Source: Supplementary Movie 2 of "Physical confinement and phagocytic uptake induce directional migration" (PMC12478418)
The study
The authors film mouse microglia-like BV-2 cells on fibronectin-coated glass, either in liquid media (unconfined) or under a layer of 1% agarose (confined). They add 2 µm beads coated with mouse IgG and test how the cytoskeleton and adhesion contribute to bead uptake and cell movement.

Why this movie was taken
It tests the Arp2/3 complex, which nucleates branched actin, using the small-molecule inhibitor CK-666 (125 µM) against the vehicle DMSO. There are four labelled panels: top, DMSO; bottom, CK-666; left, media; right, confined. Grey is relief contrast. Red is the DsRed channel, detecting the pHrodo tag on the IgG, which fluoresces in acidic surroundings such as the phagolysosome and so reports internalised beads. Cells had about 3 h to settle before beads were added and imaging began. 20x air objective, one image every 10 min for 8 h. Scale bar 50 µm.

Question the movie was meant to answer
Does inhibiting the Arp2/3 complex affect cell shape, bead uptake or migration, and does this depend on whether cells are confined?

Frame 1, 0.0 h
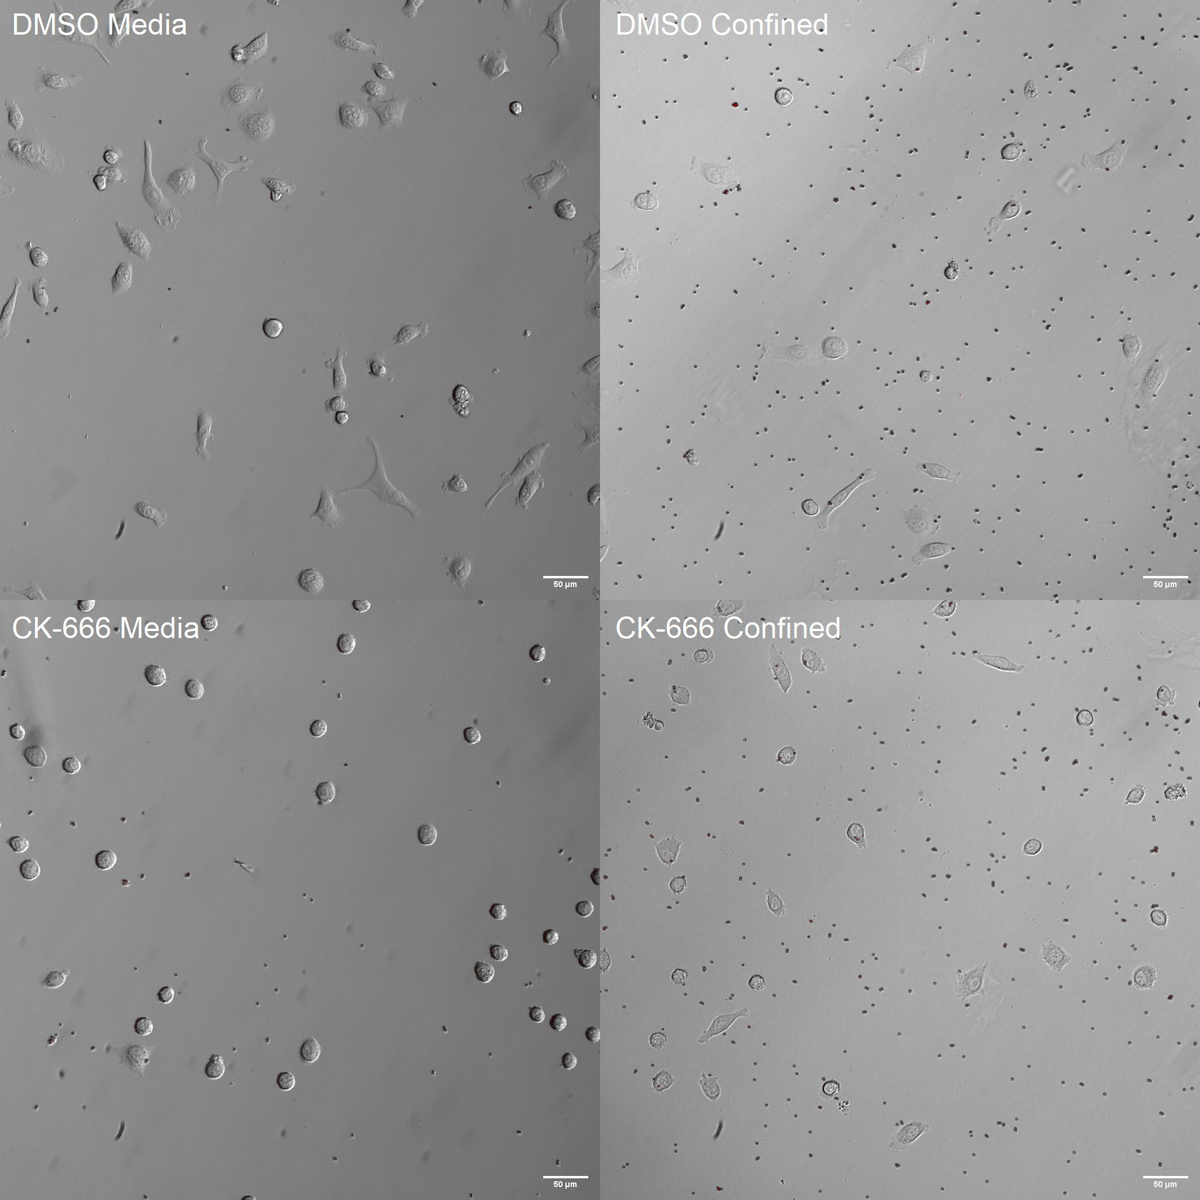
BV-2 cells are microglia-like phagocytes that crawl over fibronectin using integrin adhesions and actin. Their Fcγ receptors bind IgG on a bead, and actin then normally drives membrane around it. The new phagosome acidifies, so pHrodo lights up only after uptake and with some delay. In other cells, Arp2/3 builds the branched actin of lamellipodia and contributes to many phagocytic cups. CK-666 asks which of these jobs need it, and the agarose asks whether being squeezed against the glass can substitute for it.

Shape already differs by condition. In media, many DMSO cells have spread into elongated or multipolar forms with ruffled, fan-like ends, whereas nearly all CK-666 cells are round and compact, as expected if they cannot push out broad protrusions. Under agarose, several CK-666 cells are flattened, spindle-shaped or angular among rounder ones, so confinement probably imposes or permits some spreading without full Arp2/3 activity. Confined DMSO cells range from round to very thin and spread.

pHrodo signal is sparse everywhere, so little bead cargo has yet reached acidic compartments. Beads are plentiful on the glass under agarose but scarce in media, probably because those are still settling; early uptake counts will therefore partly reflect bead access. Migration cannot be judged from one frame.

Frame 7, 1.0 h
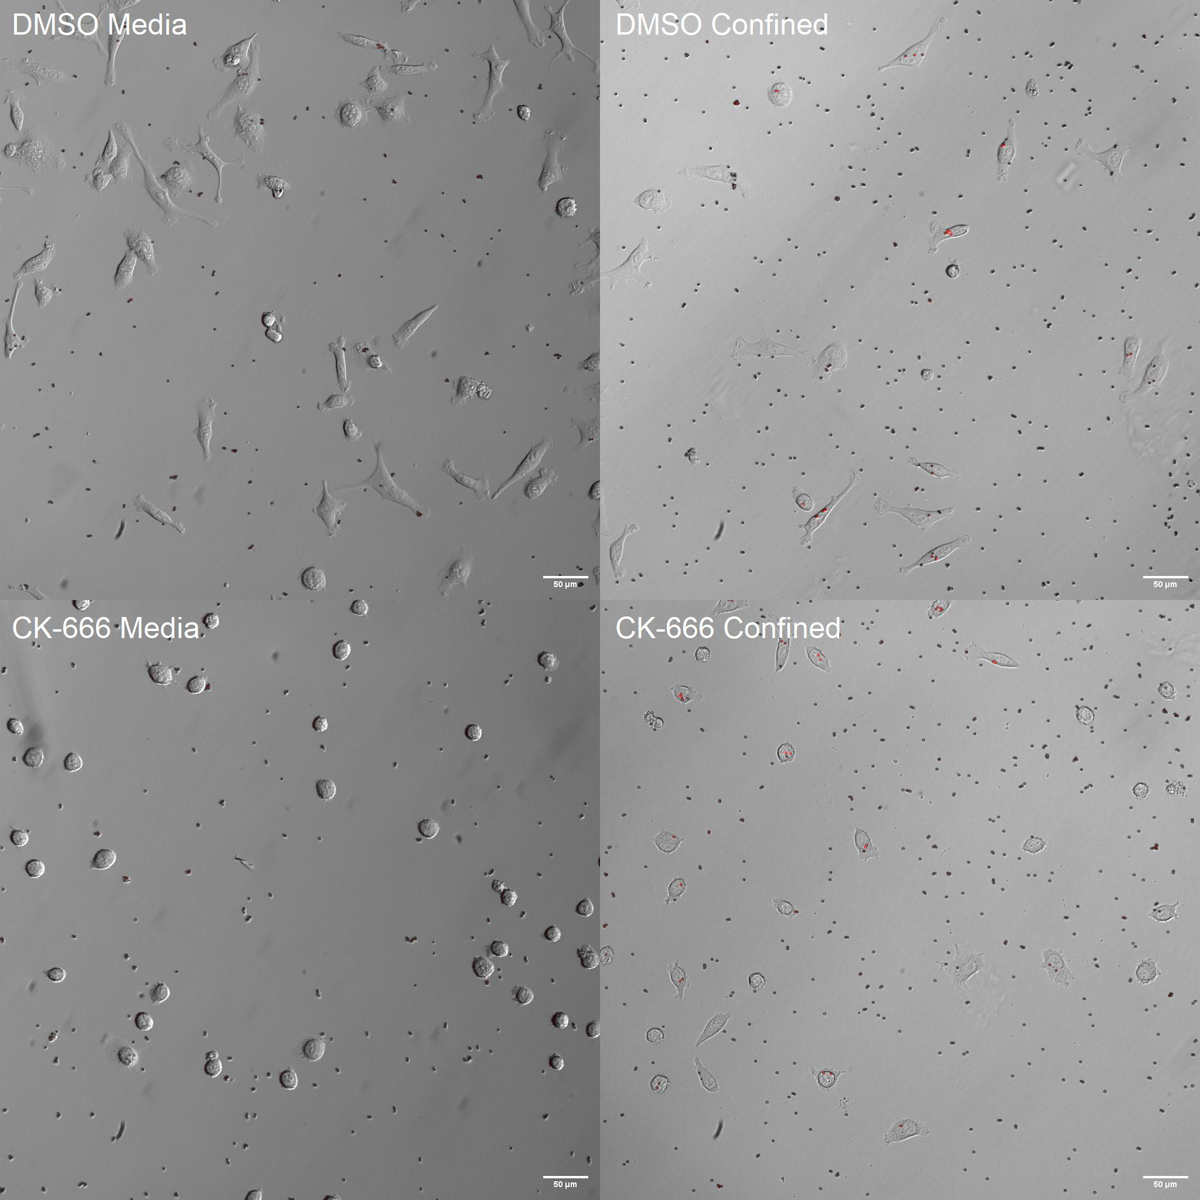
Confined cells are now internalising and acidifying beads, and they do so even with Arp2/3 inhibited. pHrodo puncta have appeared inside many cells under agarose, both elongated DMSO cells and compact or spindle-shaped CK-666 cells. This argues against a strict need for full Arp2/3 activity in uptake here. Linear actin from formins, myosin contractility or the agarose pressing beads against the membrane could probably substitute, but the movie cannot say which.

In media, beads have steadily settled onto the glass over the hour. Few DMSO cells and almost no CK-666 cells clearly contain signal, so the lag so far goes with being in media rather than with the drug, and late bead arrival plus acidification time probably explain it.

DMSO cells keep remodelling: in media they extend and reshape their processes, and under agarose several rounder cells have elongated. One round DMSO cell in media was dividing: it lengthened and pinched into two lobes within about 20 min, but the halves remain rounded and touching. Unconfined CK-666 cells stay round and barely shift, consistent with lost lamellipodial spreading. Confined CK-666 cells change shape modestly but travel little.

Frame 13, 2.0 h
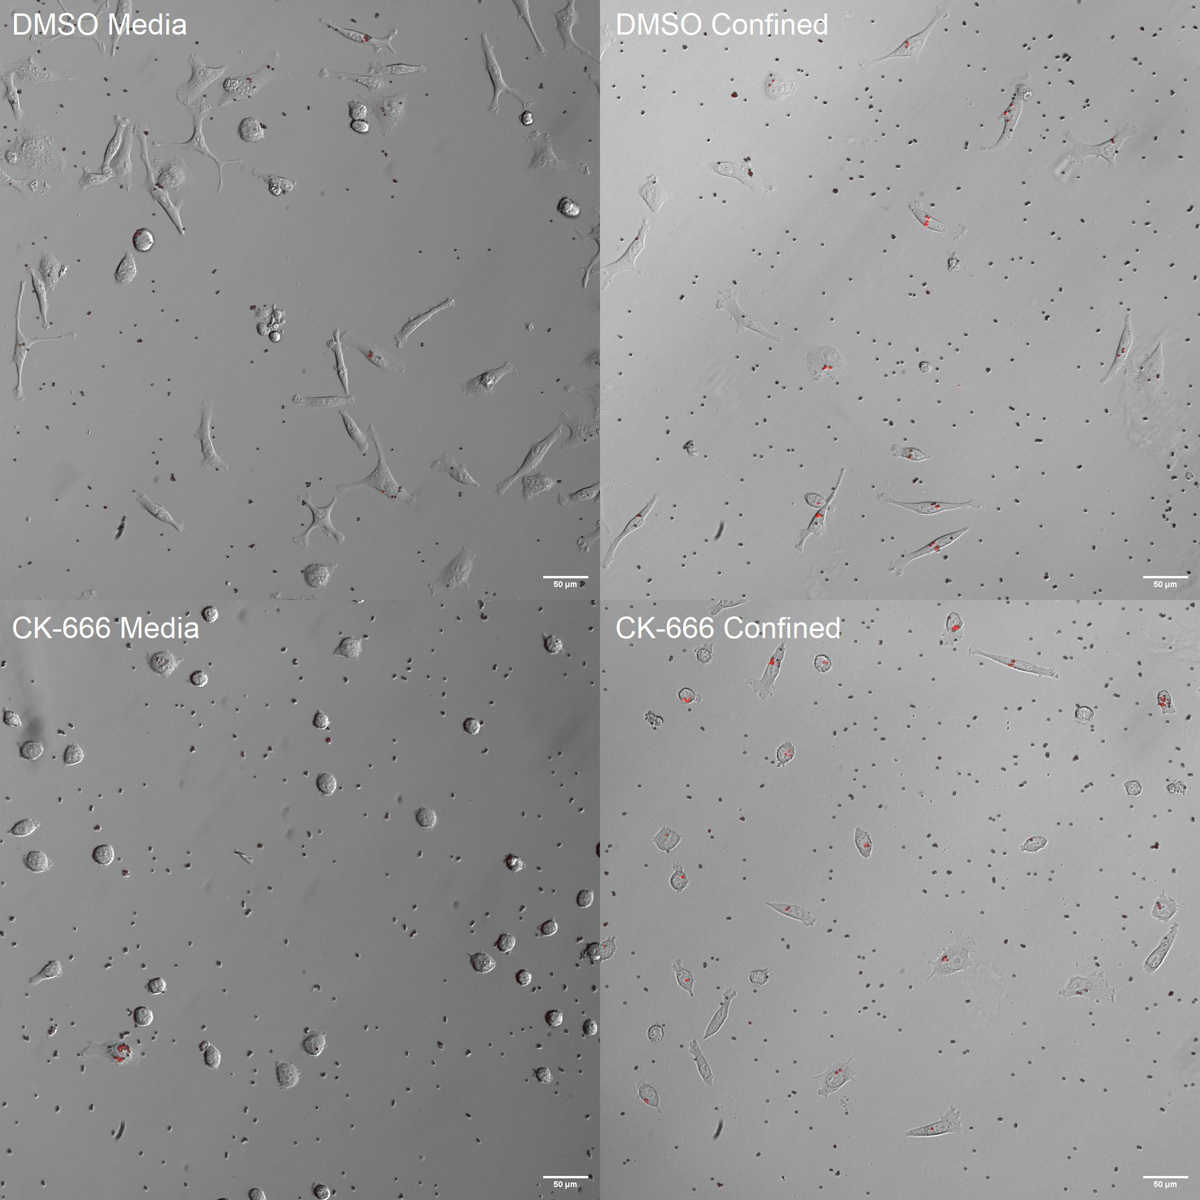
Confined CK-666 cells are now elongating as well as filling acidic compartments. One near the top has stretched into a long spindle, a compact central cell has become a tapered wedge, and others have spread irregular, frilled edges. Their pHrodo puncta have grown brighter or more numerous, so bead uptake, acidification or both continue. Squeezing probably lets contractility and linear actin shape cells without full Arp2/3 activity, although residual Arp2/3 activity is possible.

Unconfined CK-666 cells mostly remain round despite settled beads that outnumber those in the DMSO media field, so bead supply does not explain their low signal; contact time and acidification lag still matter. DMSO cells in media also carry little signal so far. The block is not absolute: one CK-666 cell, already spread when filming began, collected beads on its surface from about 1.3 h and now holds most of the signal in its field. A few others have tapered.

DMSO cells in media keep reshaping their processes, and a few more contain signal. One spread cell carrying signal rounded up within about 10 min, perhaps for mitosis. The two halves of the early division never flattened and broke up into a lobed cluster from about 1.2 h, probably by apoptotic blebbing. Displacement remains modest in all conditions.

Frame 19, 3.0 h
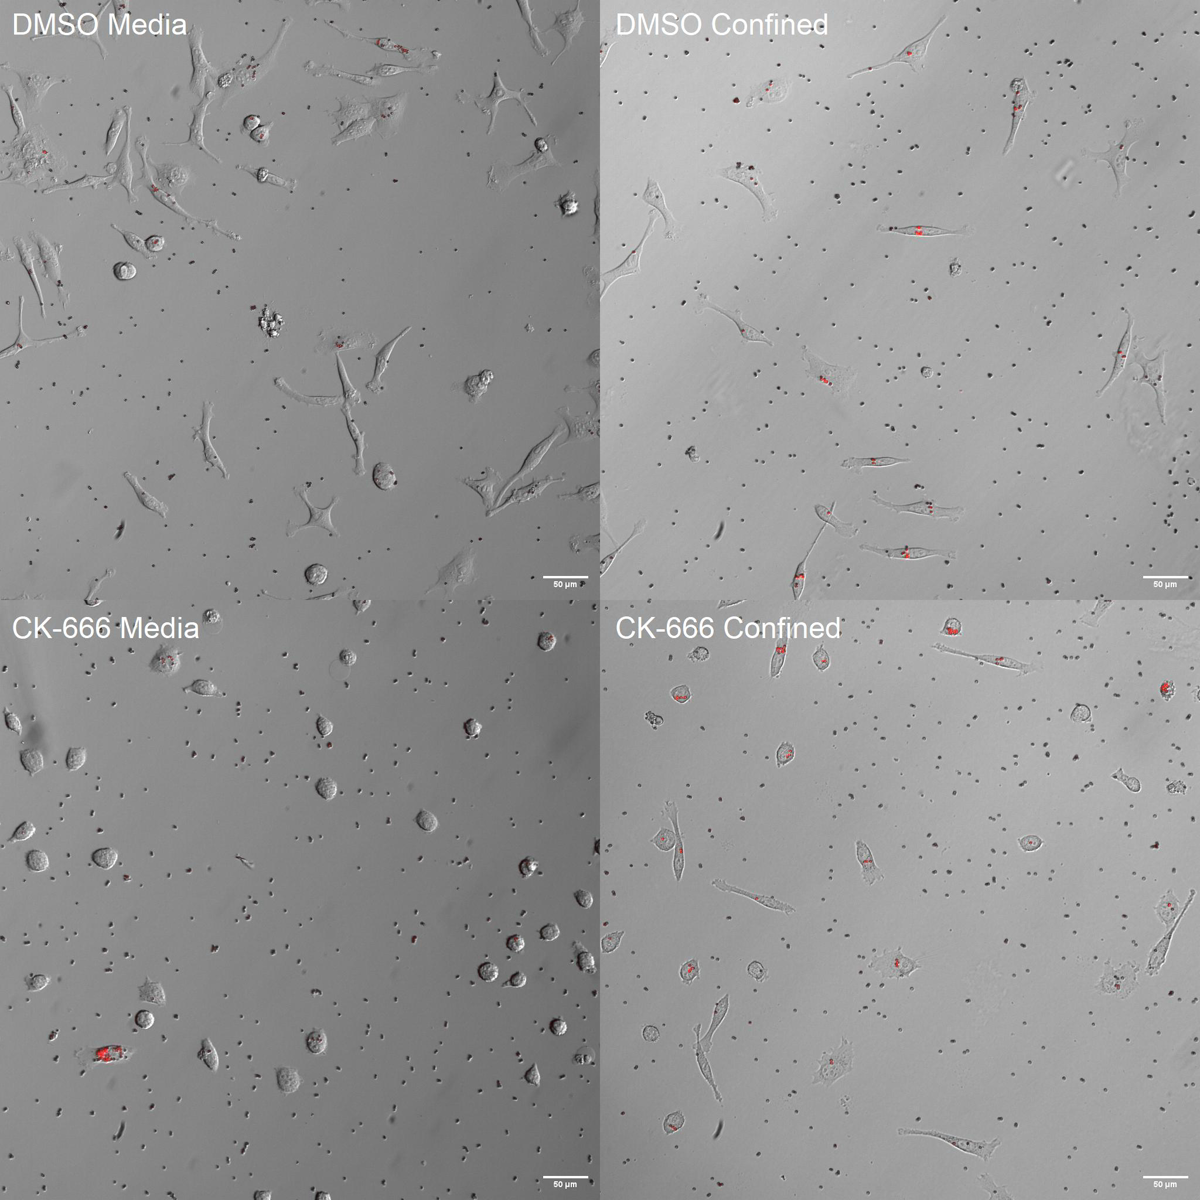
Confined DMSO cells now pair spindle shape with real displacement: one signal-bearing cell near the bottom crawled steadily for about a cell length, drawing out a thin tail, and a fan-shaped cell narrowed into a straight spindle. Confined CK-666 cells also lengthen, a round one becoming a spindle and a wedge nearly doubling to about 115 µm, but their bodies move less; the wedge's cargo shifted only about 25 µm. Confinement therefore seems to rescue polarity more than migration, perhaps through contractility and linear actin, with branched actin still helping advance the front.

In media, CK-666 cells stay mostly round, yet several have gained pHrodo puncta. The early strong eater is brighter and alone holds about three-quarters of the signal in its field, so uptake by the rest looks low rather than abolished.

Much of the rounding among DMSO cells in media is cell division. The signal-bearing cell that had rounded by 2.0 h divided at about 2.3 h, and one daughter flattened soon after; a second round cell cleaved by 2.5 h and its daughters are beginning to spread, and a neighbour is cleaving now. One multipolar cell also retracted its processes over about half an hour, possibly for the same reason. The older lobed cluster stays clumped, favouring apoptosis.

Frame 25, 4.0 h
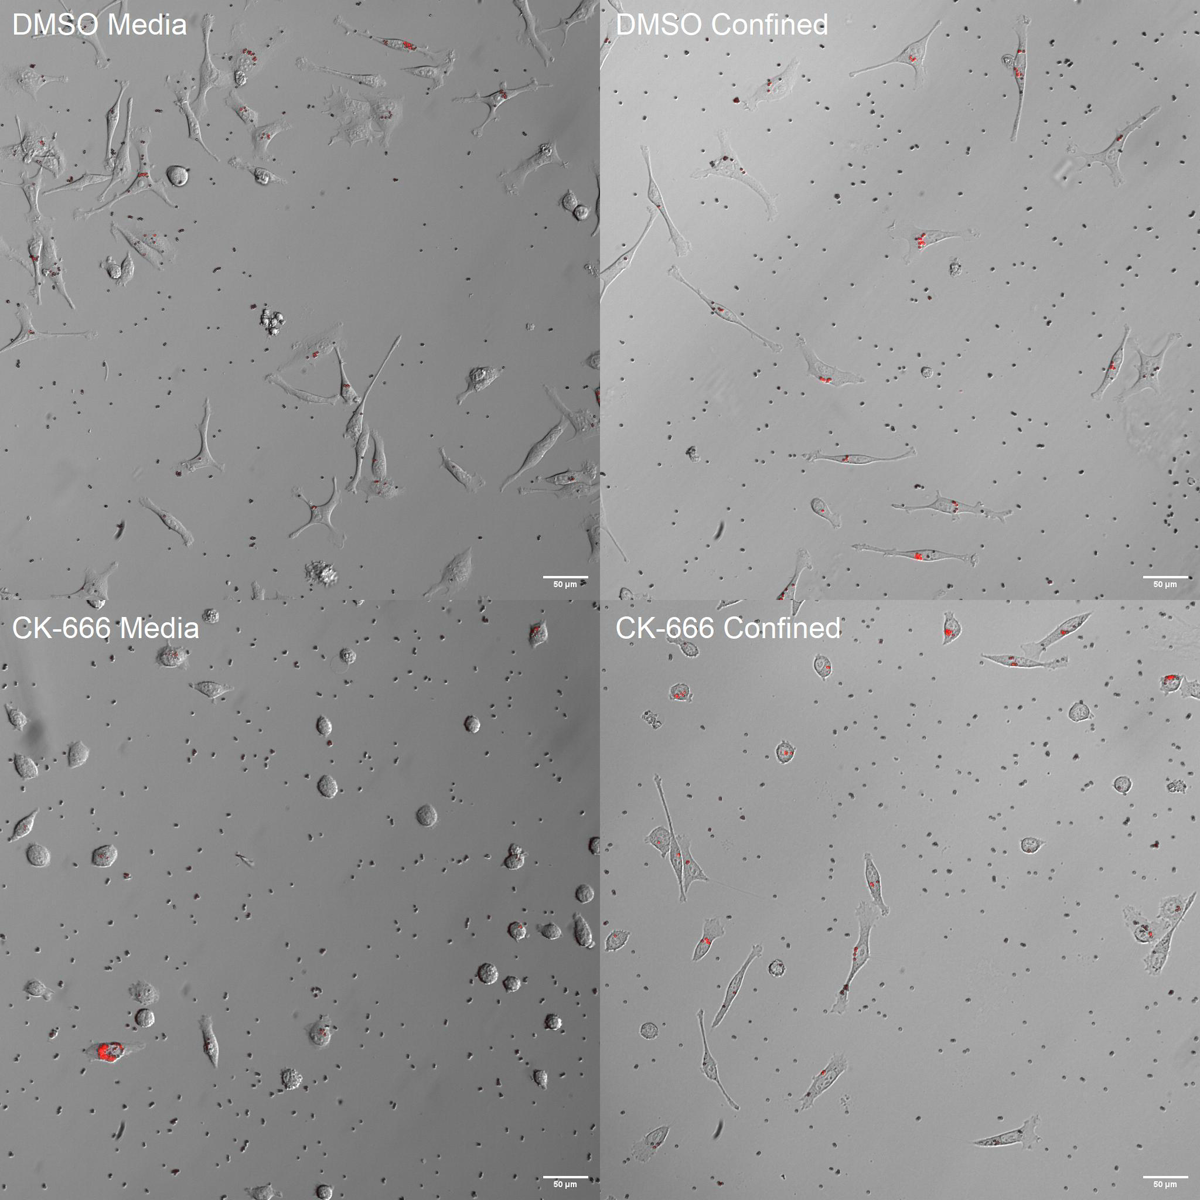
Unconfined DMSO cells are dividing while they forage, so rounding here is not always a migration step. One signal-bearing round cell split into two within about 10 min, and both daughters began flattening soon after, consistent with mitosis and integrin re-adhesion. Another round cell became smooth, then erupted into blebs all over between two frames. Blebs of this kind occur in cytokinesis as well as apoptosis [PMC6391022], so its fate is still open. More spread DMSO cells now carry pHrodo puncta, including a star-shaped cell that lacked clear signal an hour ago.

Confined CK-666 cells now move as well as elongate. A frilled, signal-bearing cell has become a long spindle displaced by about 50 µm, and others shifted by up to about a cell length. This weakens my earlier view that confinement rescues polarity more than migration. Contractility and linear actin may drive this movement, though residual Arp2/3 activity remains possible.

Unconfined CK-666 cells still mostly stay round and nearly stationary. A few are tapered, and puncta persist or brighten in a minority, so their uptake still looks reduced rather than abolished.

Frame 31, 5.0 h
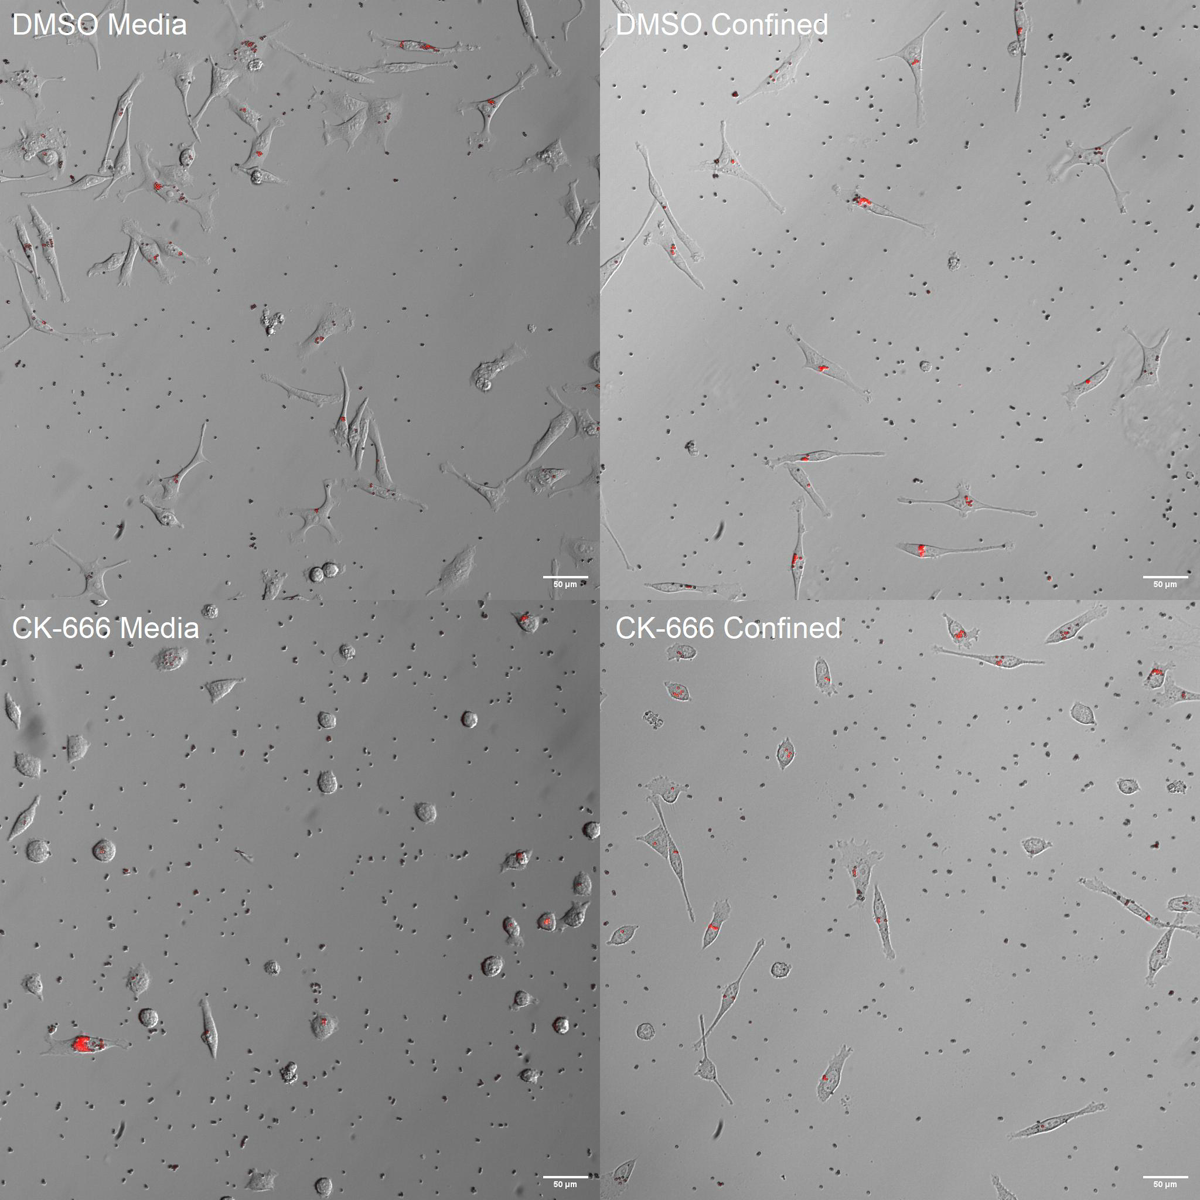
Confined CK-666 cells are still gaining polarity and some are migrating. Several compact cells have drawn out pointed ends into lens shapes, and two central neighbours slid past each other: the spindle moved about 45 µm one way, while the other cell advanced roughly twice as far behind a broad, frilled front. That front could reflect residual Arp2/3 activity or protrusion by linear actin and pressure. Confined DMSO cells also travel well; one signal-bearing cell covered about 70 µm, trailing a thin tail.

Unconfined CK-666 cells mostly remain round and nearly stationary, but a neighbouring group gained or brightened pHrodo puncta, adding to evidence for delayed rather than absent uptake. The early strong eater stretched and crawled about 30 µm, so a heavy bead load does not prevent movement.

In media, the blebbing DMSO cell resolved into two smooth round cells within about 20 min. Its blebs therefore accompanied division, not death, and the daughters are still rounded and touching at the end of the hour, not yet re-adhered.

